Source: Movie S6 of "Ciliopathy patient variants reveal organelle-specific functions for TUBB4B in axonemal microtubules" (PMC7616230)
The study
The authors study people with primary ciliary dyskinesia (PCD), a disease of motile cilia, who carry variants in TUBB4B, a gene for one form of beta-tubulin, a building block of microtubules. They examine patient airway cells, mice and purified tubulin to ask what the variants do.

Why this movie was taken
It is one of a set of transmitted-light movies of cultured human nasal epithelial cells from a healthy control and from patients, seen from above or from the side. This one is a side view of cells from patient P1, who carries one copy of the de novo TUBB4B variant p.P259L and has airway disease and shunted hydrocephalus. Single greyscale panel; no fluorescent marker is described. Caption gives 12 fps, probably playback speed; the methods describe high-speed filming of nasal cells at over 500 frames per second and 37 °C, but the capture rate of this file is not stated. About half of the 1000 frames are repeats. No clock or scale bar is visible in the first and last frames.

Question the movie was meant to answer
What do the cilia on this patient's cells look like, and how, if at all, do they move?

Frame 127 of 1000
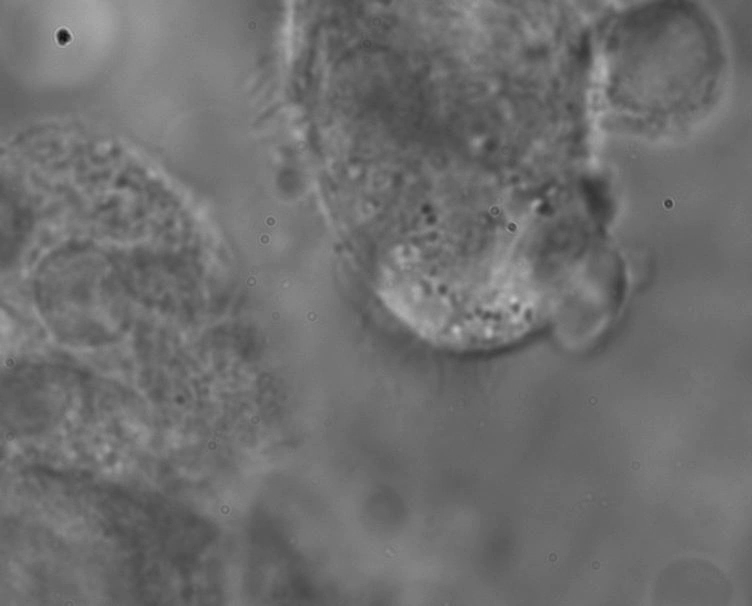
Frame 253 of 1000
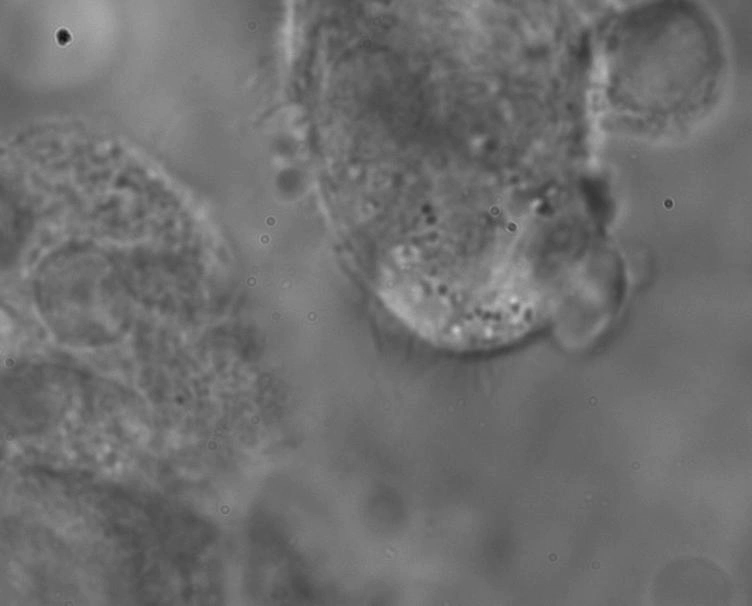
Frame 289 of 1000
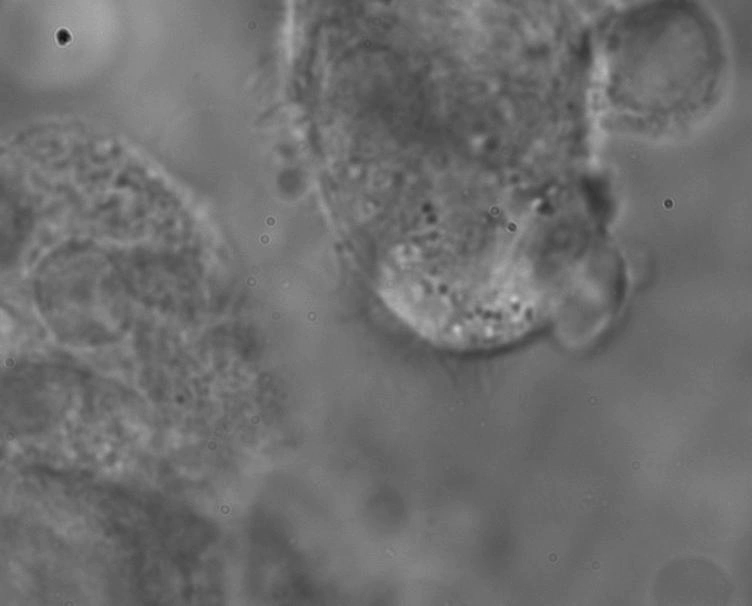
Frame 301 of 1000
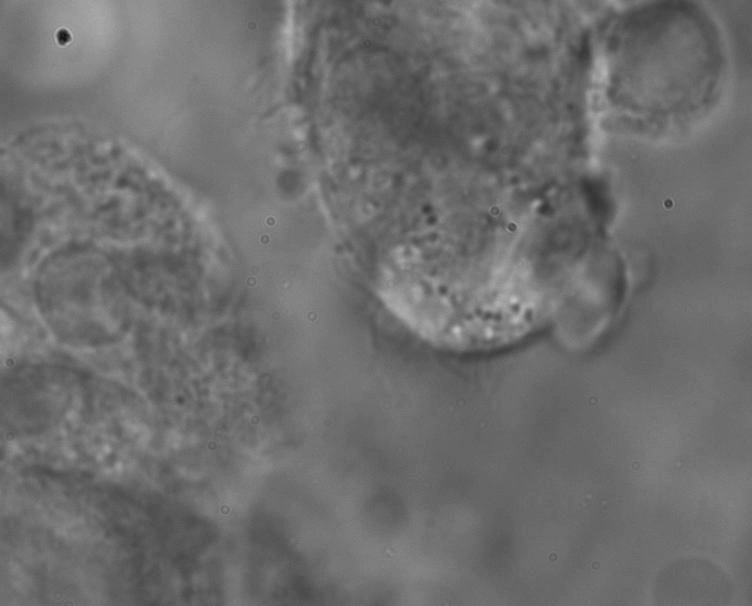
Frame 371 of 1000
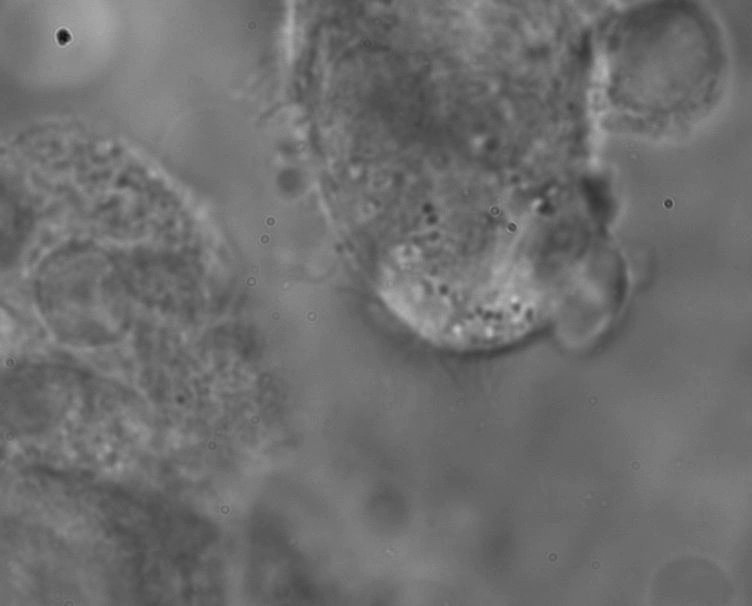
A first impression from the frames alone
Both cilia seem to beat faster when in step and slower when opposed, suggesting weak coupling without locking. The notes treat the two cilia as independent clocks, but the event times recorded there suggest otherwise. Turn-cilium hang-to-hang cycles starting at opposition (141-199, 405-459, 615-671, 879-935) last 58, 54, 56 and 56 frames. Those spanning in-step moments (33-85, 251-301, 513-563, 935-983) last 52, 50, 50 and 48. The flank cilium trends the same way: 44-46 frames next to opposition, mostly 40-44 next to in-step moments. Inference: neighbours moving together may lower each other's viscous drag, so each speeds up without being captured. This would mean the fluid or cell surface still links sparse cilia, and that the rate mismatch exceeds the coupling strength. Caution: differences are only a few frames, event times were read by eye, duplicated frames limit timing to about two frames, and an uneven time base could mimic a shared speed change.

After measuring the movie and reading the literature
Two neighbouring patient cilia speed up in step
In one pair of neighbouring cilia on one cell from a patient with a tubulin mutation, the two never lock together, yet both beat slightly faster while they move in step and slower while they are opposed, so they seem still to feel each other.

What could not be tested comes first. There is one usable pair, with four slips; no viscosity, spacing or ablation experiment exists; and S5, the only other testable movie, is negative (0 of 11 tests). The cause of the effect is therefore inference.

The movie shows a rounded nasal cell from patient P1 carrying a few single motile cilia. Two neighbours, one on the flank and one where the flank turns into the dome, can be followed separately. The first reader suggested that both speed up in step and slow when opposed. I tested this with automated phase tracking on 500 non-repeated frames.

The cilia do not lock: 23.25 flank beats against 19.0 turn beats. Across a slip the turn cilium's period swings from about 49 frames near in-step to about 57 near opposition, the flank cilium's from about 42 to 45; movie halves agree. By phase tracking the slowing is present in 4 of 4 slips for each cilium. By separate tip events it is present in 3 of 4 for the turn cilium and reversed in the last. Cycle shuffling gives p=0.0025 for turn and 0.03 for flank; events give 0.01-0.02. All 14 tracking settings agree. Corrected for all 20 pairs compared, turn is borderline and flank fails. Several of the reader's own cycle lengths were wrong.

Two artefacts could imitate this. A faulty clock would move all cilia together, but flank keeps time to 1.7 frames while turn wanders by 4.0, and the dome and long cilia show no dependence. Overlapping shafts could leak signal at the slip frequency, but constant-rate synthetic movies show no modulation and re-inserted modulation is recovered, though occlusion is imperfectly simulated.

Near opposition the flank shaft is seen sweeping over the raised turn shaft; in step they move the same way. Drag, lubrication and brushing would all slow opposed beating, and overlap in projection occurs in both states, so they are not separated. In S5 the test would have found a 9% effect in 8 of 9 pairs, but a 3% effect in none. Its tufts are mostly farther apart, which suits a short-range effect but equally a chance result.

The source paper reports beat frequency and 'slow dyskinetic beat', not coupling. That in-phase cilia should beat faster is already stated in PMC9940908; flagellar pair coupling is established in Volvox. In Chlamydomonas the sign is opposite. What remains new is one human patient pair followed beat by beat: a likely real, modest example of a known kind. More close pairs and a viscosity change would decide it.

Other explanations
1. Uneven frame duplication or time base: about 3%. Against: timing residual 4.0 frames in turn but 1.7 in flank over the same frames; dome and long cilium do not follow the slip phase with either cilium (all p at least 0.32); no repeated kept frames. For: single skipped frames cannot be excluded; when dome rate is scanned directly there is a small component near 4.25 (R2 0.22) of opposite phase.
2. Image crosstalk, which also recurs at the slip frequency: about 8%. Against: constant-rate synthetic movies give none; a tip box and shifted boxes agree. For: shafts overlap and the additive model explains only 25% of box variance, so occlusion and waveform change are not fully simulated.
3. Chance jitter: about 13%. Against: p=0.0025/0.03, halves agree. For: same data generated the idea, 18 turn cycles, event p 0.01-0.02, slip 4 reversed by events.
4. Steric brushing rather than fluid, if the interaction is real: about 40%; not separable in projection.
5. Basal or cortical coupling, if real: about 10%; untested.

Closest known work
Nearest: PMC9940908 (opened; zebrafish multiciliated nose): states that cilia 'should beat faster (or slower) when they are synchronized in-phase (or in anti-phase)' because friction falls or rises, citing earlier work, and that collisions between unsynchronised cilia could slow them. Same prediction and sign; differs: dense carpets, no single pair followed beat by beat. Left as new: one directly followed pair in human PCD cells.
PMC4113993 (opened; Volvox pairs): fluid-only coupling of flagella of different rate, noisy Adler model, locking when close. Differs: alga; passages read analyse phase and frequency difference, not common speed-up.
PMC10556628 (opened; theory): near-field coupling can be nonreciprocal, compatible with 9% against 3%.
PMC3973360 and PMC7616080 (opened; Chlamydomonas): opposed or slipping beating is faster, with changed waveform; opposite sign, mirror geometry.
Pellicciotta et al. 2020 PNAS (mouse brain cilia), cited in PMC9940908: not opened.

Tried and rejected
Whole-box PCA (dominated by slow drift). Lower tip box and outer box (split or mixed pulses). Long cilium (11 cycles), dome cilium (12.3) and upper strand (14, unreliable, residual 26.5 frames) as partners: turn and flank rates do not depend on them. Splitting turn beat into hang dwell and away time: R2 0.29 and 0.10, no single stalled stage. Contact in projection as discriminator: present in both states. A frame-timing script failed on an encoding error, not repeated. S5 pairs: none positive, power checked.

